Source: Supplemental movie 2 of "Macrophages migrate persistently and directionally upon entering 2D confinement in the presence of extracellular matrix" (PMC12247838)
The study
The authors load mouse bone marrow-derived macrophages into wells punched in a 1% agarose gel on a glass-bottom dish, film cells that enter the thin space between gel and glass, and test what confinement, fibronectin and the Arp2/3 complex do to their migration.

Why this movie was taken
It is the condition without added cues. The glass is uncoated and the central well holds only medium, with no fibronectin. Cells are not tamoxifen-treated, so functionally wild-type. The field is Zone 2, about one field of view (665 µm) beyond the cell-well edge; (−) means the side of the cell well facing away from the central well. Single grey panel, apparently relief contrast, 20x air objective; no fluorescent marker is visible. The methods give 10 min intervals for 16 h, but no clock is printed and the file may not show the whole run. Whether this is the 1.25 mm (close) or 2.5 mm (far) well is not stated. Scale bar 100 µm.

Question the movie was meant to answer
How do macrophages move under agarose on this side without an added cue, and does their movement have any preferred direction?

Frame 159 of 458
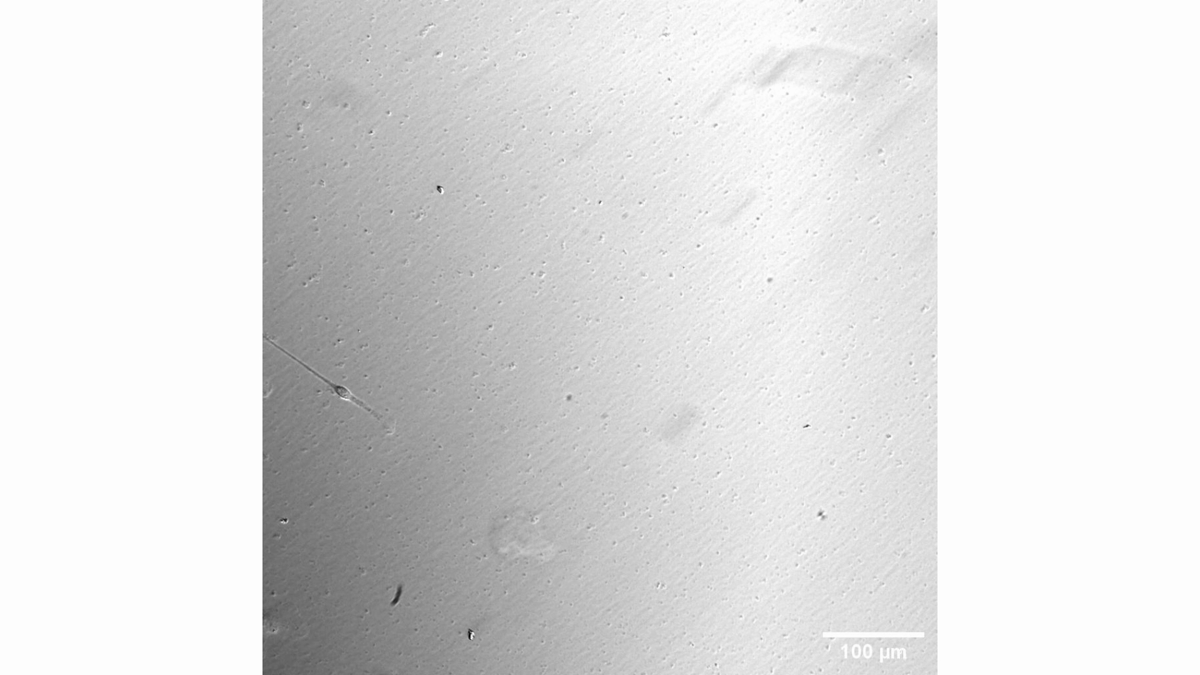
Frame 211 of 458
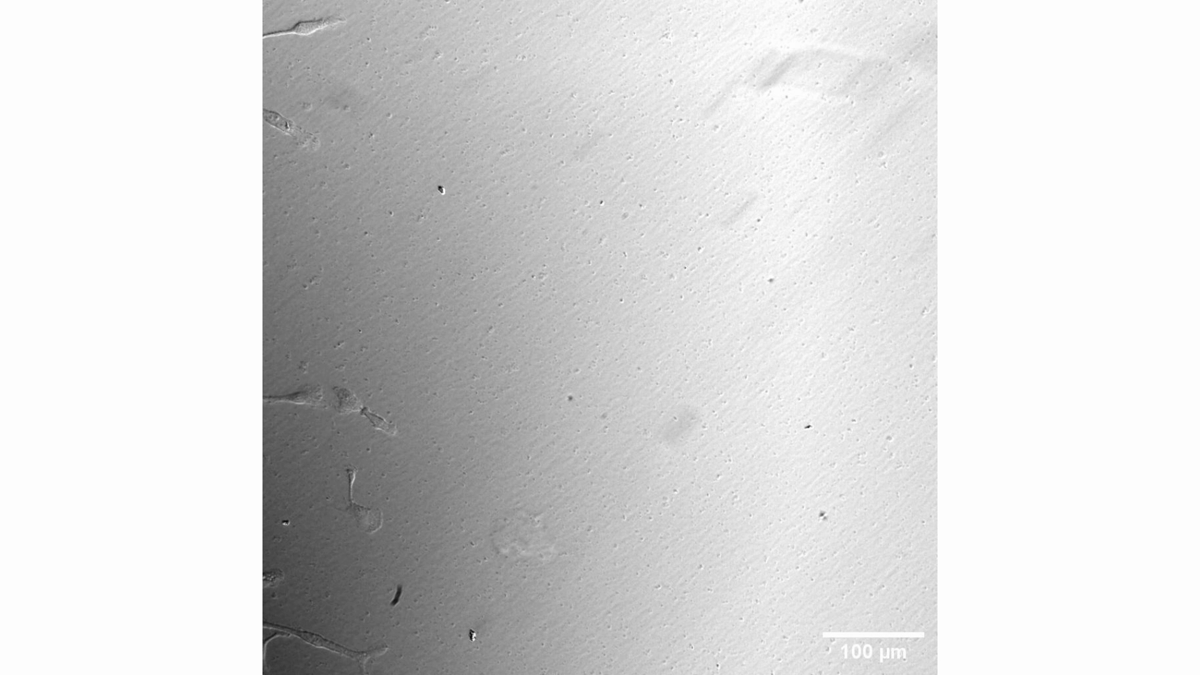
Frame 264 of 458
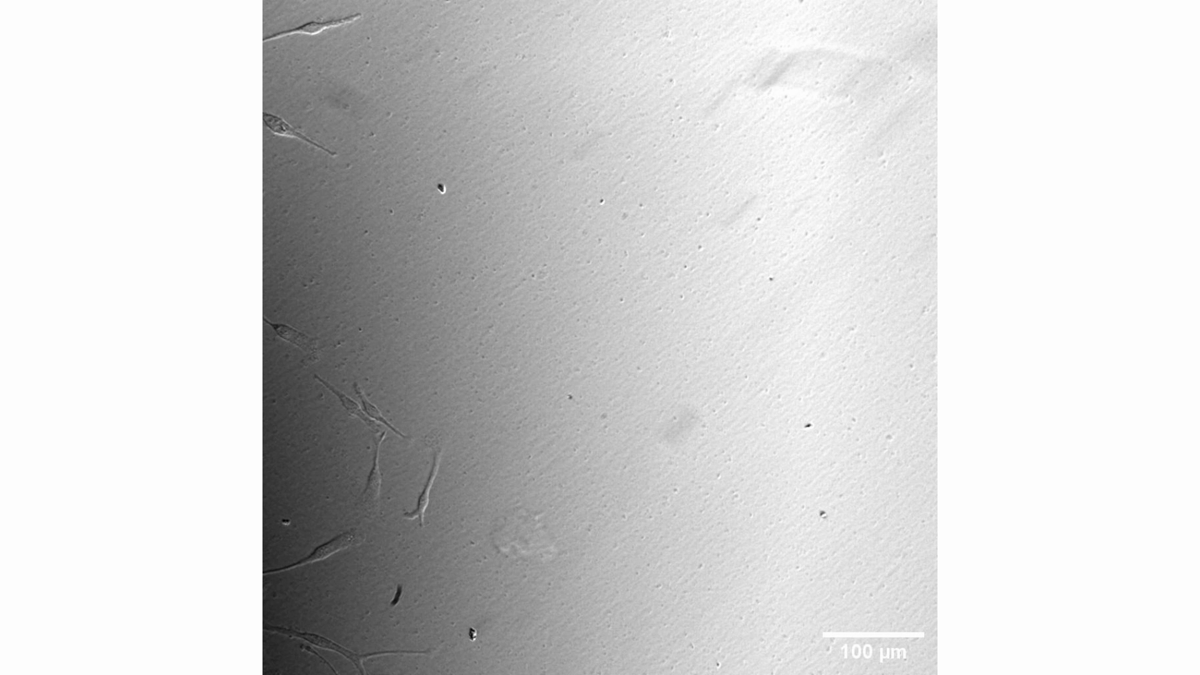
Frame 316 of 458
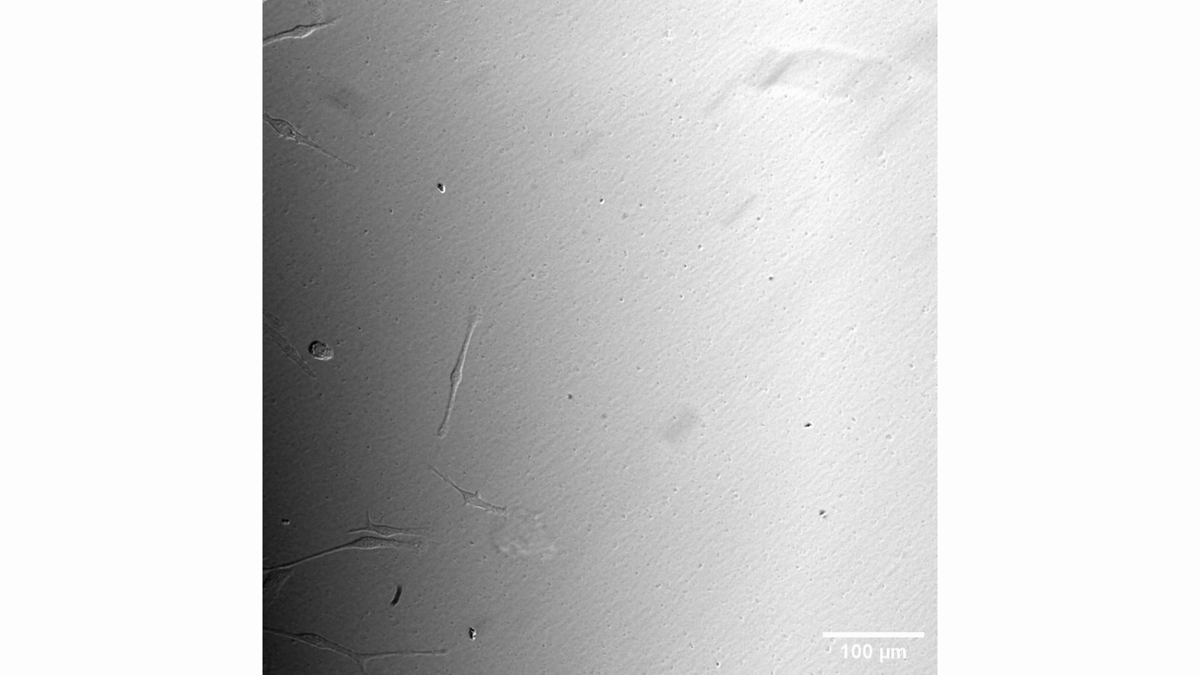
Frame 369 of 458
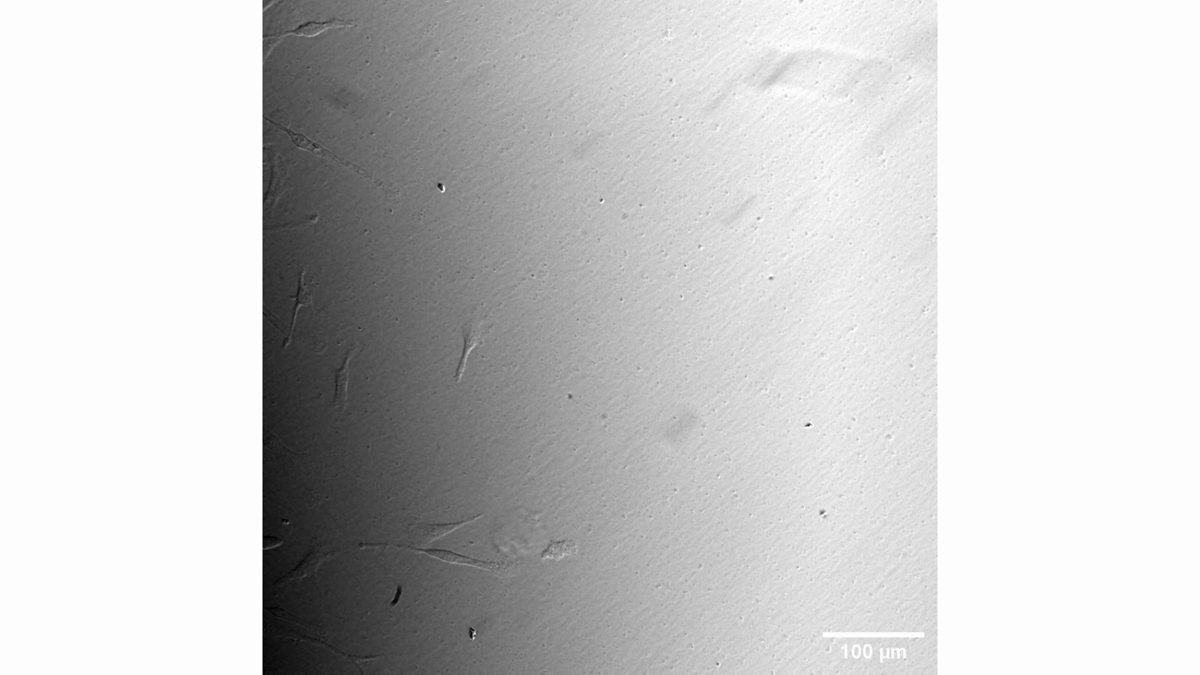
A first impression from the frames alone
Migration axis appears to survive mitosis. The pioneer crawls along one oblique line, withdraws front and tail, rounds up and divides. Its daughters respread end to end on nearly the same line (frames 211-237). The inward daughter then follows much the same oblique course and becomes the deepest cell. At frame 201 the rounded mother still has a small remnant on its old rear side, so polarity may not be fully erased. It is established in other cells that retraction fibres and adhesive remnants can orient the spindle and guide respreading. It is inference that this gives directional memory here. The second division is a partial counterexample: its daughters end up roughly parallel to each other and to the entry edge (frames 355-369), not on the mother's oblique axis.

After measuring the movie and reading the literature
Macrophage daughters keep mother's line, part oppositely
In one of the two divisions in this movie, a stretched macrophage under agarose split along its own travel line and both daughters stayed on that line but left in opposite directions, so the line outlasted division while the heading did not.

What could not be tested comes first: no fibre, spindle or adhesion is visible, and five divisions from two movies cannot give a rate. The claim is a description of one family, with a known probable cause.

A lone, very stretched macrophage crawls under agarose along one oblique line, pulls in both ends, rounds up and divides. The movie holds 56 distinct images; the rest repeat. The mother's axis is 36-40 degrees, the two-cell stage 39, the respread pair 35-36. A remnant sits on the old rear side at frame 196. Both daughters lie end to end on the mother's line.

For about seven images neither travels far. Then the inward daughter follows the line, within 15 µm, for about 330 µm. Its sister goes back toward the entry edge, also on the line. The axis is kept; the heading is not. Three neighbouring cells on the same ground lay a median 47 degrees off it, which speaks against a shared cue.

The second division limits this to 1 of 2 pairs. It cleaves loosely along its mother's axis (within about 7-18 degrees, badly measured at the shaded edge), but both daughters then turn near vertical and part. In media-4 one elongated mother (45) cleaves at 46 and its pair respreads at 47-48, before one daughter branches; the film then ends. Two poorly elongated mothers deviate by 13 and 57 degrees, and one of those pairs comes back together. So cleavage near the mother's axis holds in 3 of 3 elongated mothers, and later travel on it in 1 pair. My search for further divisions was incomplete.

The simplest account is published: retraction fibres orient the spindle and lead daughters back into the mother's footprint (PMC7614879), and embryonic mesenchymal sisters part in opposite directions and then migrate persistently (PMC10553821). Applying fibres here is inference. They cannot reach past the mother's front, so the inward daughter's later course is more likely ordinary persistence. A track left in the gel by the mother is not excluded.

The source paper, searched by keyword, does not treat division. Figure 1 and Supplemental Figure 2 plot forward index, velocity, persistence and distance for this condition; Supplemental Figure 1 shows confinement. What remains new is the setting and one pair followed for hours. I score it low: real, but a new example of known shape memory.

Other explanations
1. Local track, groove, or gel tunnel/trail left by the mother (about 10-15%). For: the outer daughter retreats over the mother's path. Against: neighbours on the same ground take other axes (median 47 degrees off); background striping runs the other way (up to the right). A trail used only by these sisters is not excluded. One follower reading did match (2 degrees), briefly.

2. True inheritance of front-rear direction (<5%). Against: sisters part in opposite senses in 2 of 2 pairs here.

3. Chance. Against uniform random axes, three elongated mothers with mean deviation 6.7 degrees: p about 0.002; main movie's two: about 0.02; all five, mean 18 degrees: about 0.008. Post hoc, n of 2-5, indicative only. For later heading, 1 of 2 pairs, chance is not excluded.

4. Imaging artefact (<3%): frames repeat, but only distinct images were measured.

5. Identity swap at frames 264-271: would change which sister went where, not that they parted.

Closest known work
Nearest: PMC7614879 (opened by passages): retraction fibres position the spindle and are a memory of interphase shape; daughters respread into the mother's footprint. Same: cleavage and respreading axis. Differs: unconfined MCF10A epithelial cells, no long tracking.

PMC10553821 (opened by passages): newborn embryonic mesenchymal cells are displaced in diametrically opposite directions, then migrate persistently for about 3 h, division plane aligning with tissue tension. Same: sisters part. Differs: tissue, tension cue, immediate movement; here division 1 sisters stall first.

PMC4872764 (opened by passages): long-axis rule in 3D collagen and microchannels; those cells stay elongated, ours round.

PMC4910015 (abstract in search only): edge retraction correlates with spindle axis.

Left as new: only the cell type and setting (macrophages under agarose), and one sister pair followed for hours on one line. One targeted macrophage search found no match.

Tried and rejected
Brightness/compactness detection gave too many candidates. Strips of the strongest short-lived ones found the media-4 divisions but were capped at 66 in media-3, 5, 7; media-1 was not strip-searched. A roundness filter caught division 1 but missed division 2 and the media-4 divisions, so its negatives do not count. A sphere-template match returned nothing and was dropped. Glass striping as guide rejected by orientation; inherited heading rejected because sisters part. Following division B's sisters failed: too crowded to identify them. Division A's daughters come back together by the end of the strip, against a general rule of dispersal.

